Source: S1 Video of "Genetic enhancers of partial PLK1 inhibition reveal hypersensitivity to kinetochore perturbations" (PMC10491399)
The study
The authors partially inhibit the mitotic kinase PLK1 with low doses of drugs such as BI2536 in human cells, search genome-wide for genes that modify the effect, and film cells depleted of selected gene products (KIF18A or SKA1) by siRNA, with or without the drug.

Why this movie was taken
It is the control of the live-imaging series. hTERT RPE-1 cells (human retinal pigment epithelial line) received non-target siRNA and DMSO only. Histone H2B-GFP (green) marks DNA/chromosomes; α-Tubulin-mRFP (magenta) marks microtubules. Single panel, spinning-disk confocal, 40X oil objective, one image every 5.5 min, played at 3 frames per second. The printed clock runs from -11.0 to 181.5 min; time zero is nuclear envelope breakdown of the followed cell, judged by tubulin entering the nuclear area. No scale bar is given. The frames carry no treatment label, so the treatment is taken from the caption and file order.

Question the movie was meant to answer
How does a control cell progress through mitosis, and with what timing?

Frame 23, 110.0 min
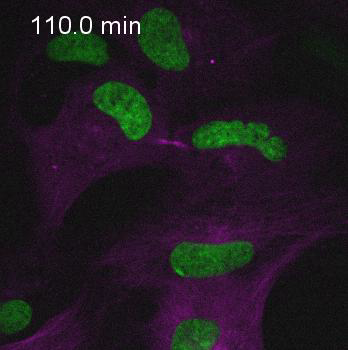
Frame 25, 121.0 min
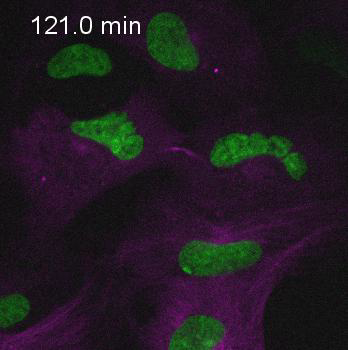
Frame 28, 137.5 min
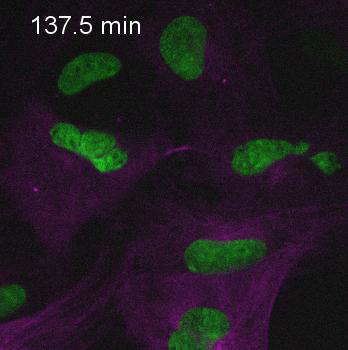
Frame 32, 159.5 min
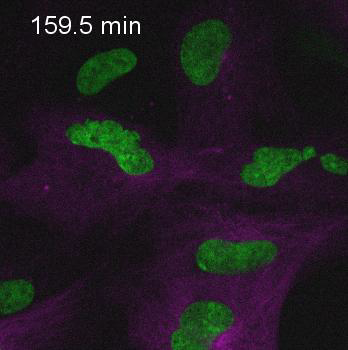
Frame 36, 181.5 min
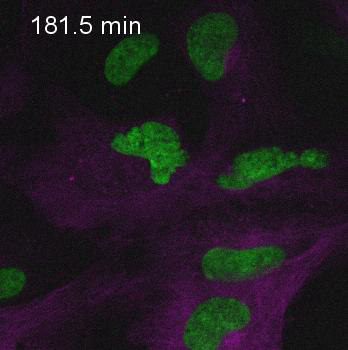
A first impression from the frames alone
A nuclear lobe is drawn out from a joined nucleus, parts by a chromatin-poor gap and later returns. Seen: the far lobe is joined by a narrow neck at 110 min, lies across an H2B-poor gap from 132 min and abuts the bud again by 181.5 min. Sister chromatids parted with no visible laggard, and the lobe came from an initially joined nucleus. Inference: a thin membrane tether without chromatin could survive and pull the lobe back. Complete pinching in G1 would be a micronucleus route independent of a lagging chromosome. In a control cell, this would matter for scoring micronuclei after PLK1 inhibition.

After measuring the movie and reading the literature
A young nucleus's lobe separates, then returns
In one of the two daughter nuclei of a single undrugged control cell, a lobe holding about one-sixth of the visible DNA label moved away across a gap with almost no DNA signal for about half an hour and then came back into contact; whether it stayed tied by an unseen strand was not tested.

What cannot be tested comes first: whether the lobe stayed continuous with its nucleus. The movie has no envelope marker, photobleaching or supplied z-stack, and I did not run a blur-matched null for the gap.

What is seen, in 1 of 2 daughters of 1 control cell, supports the first reader's description. At telophase the right daughter is one compact mass with no separate fragment. Clefts appear at 93.5 min and the lobe far from the midbody is drawn out. H2B signal in the join falls from 61 counts above background at 110 min to 17 at 126.5 min and 1-9 from 132 to 159.5 min, across 4-6 pixels. It rises to 19-27 and, at 181.5 min, 51. The lobe carries 15-17% of the daughter's in-plane signal, probably more than one chromosome (inference). Focus loss contributes at 143 min, but the gap persists after recovery.

The best account, at about 60%, is a neck stretched too thin to see that then relaxes. In one S2 daughter, under PLK1 inhibition, the measured link fades to 4 counts and later stands out as a strand, so missing H2B need not mean separation. Against this, no strand is resolved in any of six S1 gap frames, three of which drop to 1-3 counts, and gap tubulin equals cytoplasm, which excludes a wide nuclear tube in this plane. The 5-10 counts on the best path may be blur. In S7 the neck stayed at or above 17 counts where measured. Complete pinching, an out-of-plane link or a chromatin-free membrane tether remain possible; fusion at the end is not shown. A tubulin focus lies in the nuclear hollow, so microtubule indentation is plausible but untested.

The part-and-return was clearly seen in 0 of 5 other movies, 0 of 10 daughters; all were treated. Narrow-necked lobes were seen in 4 of 5. No frequency can be given for controls.

The paper shows this control only to anaphase. It reports multilobed nuclei and micronuclei after combined treatment and plots nuclear shape in controls too. The nearest paper opened reports interphase buds after apparently normal mitosis, rarely seeming to become micronuclei; another shows stalks whose chromatin may be invisible. What is left as new is one reversible case in an undrugged RPE-1 cell: a caution for scoring micronuclei from single images, not a new route to them.

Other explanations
(1) Ordinary chromatin link lying in another focal plane: about 15%. For: no z-stack is mentioned in the passages read; the daughter's in-plane signal falls at frames 27-29. Against: the gap persists at frames 30-32 when signal recovers.
(2) Complete pinching into an independent body that drifts back: about 15%. For: near-background gap, cytoplasm-level tubulin. Against: return to the same bud; a faded link reappeared in S2.
(3) Chromatin-free membrane tether, the first reader's idea: about 7%. It cannot be told from a sub-resolution chromatin strand without an envelope marker.
(4) Lobe began as a lagging or separate chromosome: about 3%. One object at frames 14-19; the protrusion at frames 12-13 is on the other daughter. With one plane every 5.5 min a brief laggard is not excluded.
Separate question of cause: light or marker stress could underlie the lobing; untested. Some interphase neighbours in the same field also look irregular or indented in the supplied frames, and the sister nucleus deforms too, so abnormal shape is not confined to this nucleus.

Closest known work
Nearest opened: PMC2851613 (passages). HeLa H2B-GFP time-lapse under hydroxyurea. Same: 147/344 buds arose by protrusion of the interphase nucleus long after apparently normal mitosis; some buds appeared to become micronuclei, rarely. Differs: cancer cells, replication stress; no part-and-return in the passages read.
PMC3206950 (passages opened): interphase budding with a thin chromatin stalk; lamin B1 stains the stalk whether or not chromatin is visible. Same: link with invisible chromatin. Differs: COLO 320DM double-minute bodies, lamin B1-negative, bleb-driven.
Abstracts only: PMC4350100, YB-1 loss, lobulation tied to mislocalised microtubules; PMC13761373, blebs typically form within 12 h of mitotic exit; PMC7502055, a minority of micronuclei reincorporate, in mitosis.
Left as new: one undrugged RPE-1 daughter in which a large lobe lost and regained contact within G1. Not a new kind of event.

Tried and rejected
Focus loss as the whole cause: rejected, the gap survives recovery at frames 30-32. Lagging chromosome origin: not supported. Chromatin thread in the S1 gap: 5-10 counts above empty background, but the null ignores flank blur, so not claimed. S8 micronucleus tracking failed, locking onto crop-edge noise; its stand-off and later contact are by eye only. First split measure on S2, S5, S7 caught noise or unrelated nuclei and is not used. S7 separation measured only in frames 38 and 40-42 by the later method (25, 19, 18, 17 counts); other S7 frames gave no split. Tubulin focus could not be followed beyond frame 30: the maximum jumped elsewhere at frame 31 and the printout was cut. Fusion at 181.5 min: 51 counts between abutting bodies cannot be told from blur.

